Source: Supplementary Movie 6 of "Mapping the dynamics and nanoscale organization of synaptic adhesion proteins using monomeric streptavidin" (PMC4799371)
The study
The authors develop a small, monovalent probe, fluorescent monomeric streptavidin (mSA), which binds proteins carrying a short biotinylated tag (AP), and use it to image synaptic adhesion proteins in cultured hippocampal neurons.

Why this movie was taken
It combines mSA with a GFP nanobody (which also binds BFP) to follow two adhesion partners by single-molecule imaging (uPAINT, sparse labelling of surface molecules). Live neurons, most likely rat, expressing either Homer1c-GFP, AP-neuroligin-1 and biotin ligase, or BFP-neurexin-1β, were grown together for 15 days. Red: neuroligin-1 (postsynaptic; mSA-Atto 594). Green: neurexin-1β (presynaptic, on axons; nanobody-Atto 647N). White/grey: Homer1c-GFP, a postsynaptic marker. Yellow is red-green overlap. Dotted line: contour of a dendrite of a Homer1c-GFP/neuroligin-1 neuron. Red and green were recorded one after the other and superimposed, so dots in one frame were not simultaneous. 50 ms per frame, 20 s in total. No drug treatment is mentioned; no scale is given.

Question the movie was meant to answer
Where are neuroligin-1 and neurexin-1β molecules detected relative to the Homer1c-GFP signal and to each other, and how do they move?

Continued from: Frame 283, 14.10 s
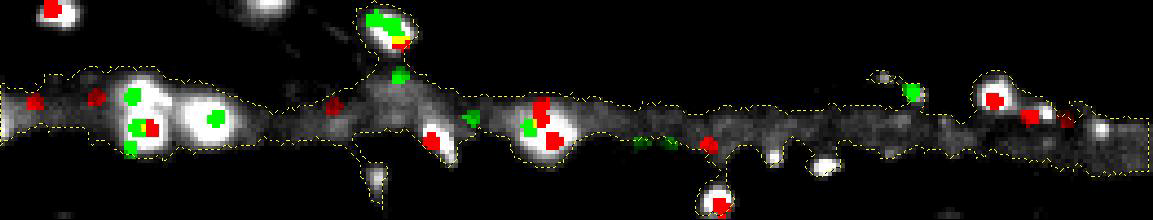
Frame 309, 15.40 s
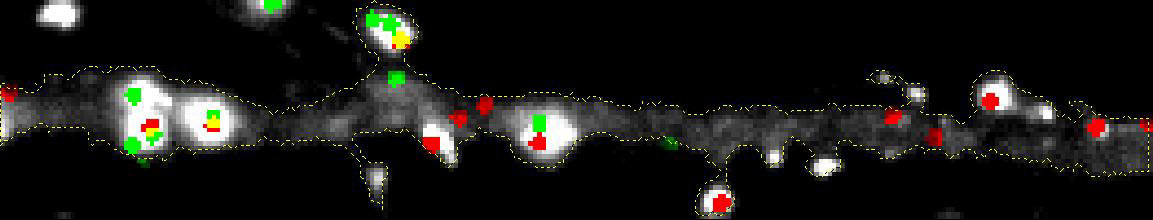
One neurexin-1β now stays just below the upper spine's neck while the membrane around it turns over. It shifts little from 14.15 to 15.40 s despite weak Homer1c, so it is probably held for this second by the axon or an unlabelled partner. One or two neuroligin-1 are detected nearby until 14.75 s, then vanish. A second neurexin-1β sits at the opposite shaft edge from 14.85 to 15.25 s without moving, so it too looks briefly held or immobile rather than diffusing.

In the adjoining cluster, neuroligin-1 flickers from 14.85 to 15.20 s, missing in several frames but always returning to nearly the same place, fitting blinking or relabelling at a retained site.

In the right half of the large pair, neuroligin-1 settles at the steady neurexin-1β's site from 15.00 s and is still there at 15.40 s. In the central patch, neurexin-1β occupies two flanks at once around 14.25 s, is mostly undetected from 14.70 to 15.05 s, then returns, so more than one axonal molecule visits a patch where neuroligin-1 holds two positions. At the far-right cluster, neuroligin-1 lies to the outer side until 14.45 s, is seen over Homer1c only briefly, and is steady there again from 15.20 s, supporting loose confinement.

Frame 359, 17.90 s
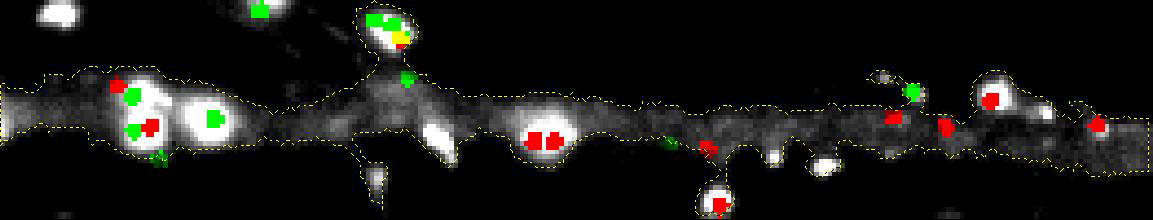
Neuroligin-1 is held at two separate sites within the central Homer1c patch while its axonal partners come and go. Both positions are occupied in most frames, yet neurexin-1β holds the upper part only until 15.70 s, is absent until 16.50 s, then crosses to the far flank twice by 17.15 s and shows two spots at 17.50 s. Postsynaptic scaffold or unlabelled partners probably hold these neuroligin-1 molecules, with the neurexin-1β membrane sampled more briefly.

Below the upper spine's neck, neurexin-1β drifts from its held place between 15.45 and 15.70 s and is then undetected until about 17.85 s. Its hold there thus lasted about a second and a half; release followed by loss of the label fits. In the adjoining cluster, neuroligin-1 keeps flickering around one place until 17.85 s and is missing at 17.90 s. The neuroligin-1 seen outside it at changing positions is last detected at 17.10 s.

Weak Homer1c does not always mean fast movement: neuroligin-1 stays at the lower round spine's base from 15.90 s without visibly entering, suggesting local confinement. In the right half of the large pair, neuroligin-1 overlies the steady neurexin-1β only in brief visits up to 16.25 s, while another holds the rim from 16.10 to 17.50 s.

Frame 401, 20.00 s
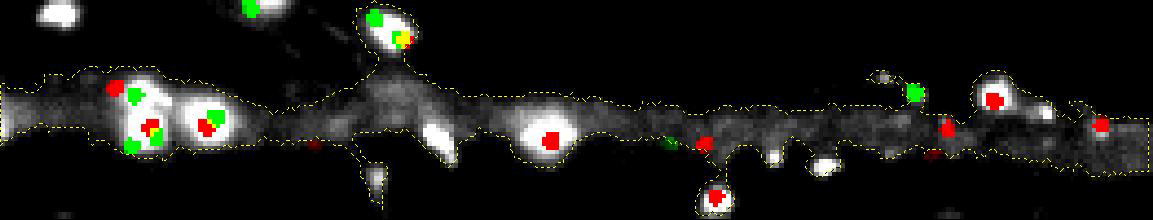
Neurexin-1β explores the axon membrane over the upper spine's base, while both partners remain in the spine head. It is near the middle at 18.60 s, then on alternate sides, including 18.95 and 19.30 s; from 19.45 s only the opposite shaft edge is briefly labelled, at the place used around 15 s. Diffusion between a few preferred sites, or successive molecules, fits.

The cluster below the upper spine loses its neuroligin-1. Detections are steady until 18.55 s, scattered until 19.60 s and absent at the end, after this site was occupied for most of the movie. Release, bleaching or probe loss could explain this.

In the lower round spine, neurexin-1β appears at the head at 18.20-18.75 s, overlapping the edge of the steadily held neuroligin-1, so an axon faces this spine too. In the right half of the large pair, neuroligin-1 repeatedly samples the steady neurexin-1β's site from 18.20 s. In the left half, both proteins occupy adjoining sites in most frames from 19.00 s.

In the central patch, neurexin-1β holds the upper flank from 18.05 to 18.85 s and recurs until 19.30 s, and neuroligin-1 reaches or is newly labelled there from 19.45 s. Neuroligin-1 stays in the round spine on the right and at the far-right cluster without visible neurexin-1β, consistent with scaffold or unlabelled partners holding it.

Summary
Neurexin-1β, on unseen axons, and neuroligin-1, on the dendrite, are membrane adhesion proteins known to bind across the synaptic cleft. Homer1c marks the postsynaptic scaffold, which probably helps hold neuroligin-1; other work finds that neuroligin-1 stays at synapses much longer than neurexin binding alone predicts (PMC9083120). At 0.00 s most detections already lie on or beside Homer1c. The upper spine and large left-hand patches contain both partners from 0.00 to 20.00 s, suggesting retention with intermittent detection.

Outside strong Homer1c, neuroligin-1 turns over faster. It steps along the shaft and passes the cluster below the upper spine without visible capture (4.40-5.10 s). About a quarter of its detections away from Homer1c have no close successor 50 ms later, against one in twenty near Homer1c. Some sites with weak Homer1c nevertheless hold it, beside the round spine on the right (0.00-8.05 s) and at the lower round spine's base (15.90-20.00 s). Neurexin-1β depends less on Homer1c: a resident flanks the far-right cluster until 9.80 s and others hold shaft-edge sites, while the upper spine's base is only visited. The cluster below the upper spine loses its neuroligin-1 after 18.55 s. Release, bleaching and renewed labelling could all contribute. Homer1c is one fixed image.

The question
Location is fairly clear: neuroligin-1 concentrates in Homer1c-rich spines and shaft patches, with additional molecules on the shaft. Neurexin-1β lies on or beside many of these patches and at sites with weak Homer1c (0.00, 6.45, 11.30 and 20.00 s). Several neuroligin-1 sites lack lasting neurexin-1β.

Overlap reports shared places, not meetings. The proteins were recorded in turn, and shifting one record in time leaves the share of neuroligin-1 spots lying over neurexin-1β unchanged, at about 17%. Both proteins show confined behaviour at contacts and apparent exploration elsewhere, but detection gaps and no stated scale prevent measurement of diffusion or binding here.

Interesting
Neurexin-1β recurs on the thin protrusion (0.00, 6.45, 11.30, 20.00 s) and at the shaft edge until 12.55 s, both with weak Homer1c. These could be young contacts, inhibitory synapses or axonal anchors. I am confident of recurrence, not identity. Staining for Bassoon, VGAT and gephyrin, and tracking binding-deficient neurexin, would distinguish them.

In the upper spine, neurexin-1β holds two positions in nearly every frame, and neuroligin-1 is detected mainly at one of them. Adhesion may be divided into subdomains; confidence is low to moderate, because probe binding is sparse and dense imaging elsewhere found neuroligin-1 filling the postsynaptic density without subdomains (PMC9083120). Simultaneous two-colour super-resolution with presynaptic and PSD-95 markers could test this.

Neuroligin-1 stays at the lower round spine's base for seconds without visibly entering, while the head keeps its own neuroligin-1. The neck may restrict exchange, or the base may be a small contact. Confidence is low, since different molecules may be involved. Continuous tracking or photoactivation in spines with measured necks, with and without actin disruption, would test it.

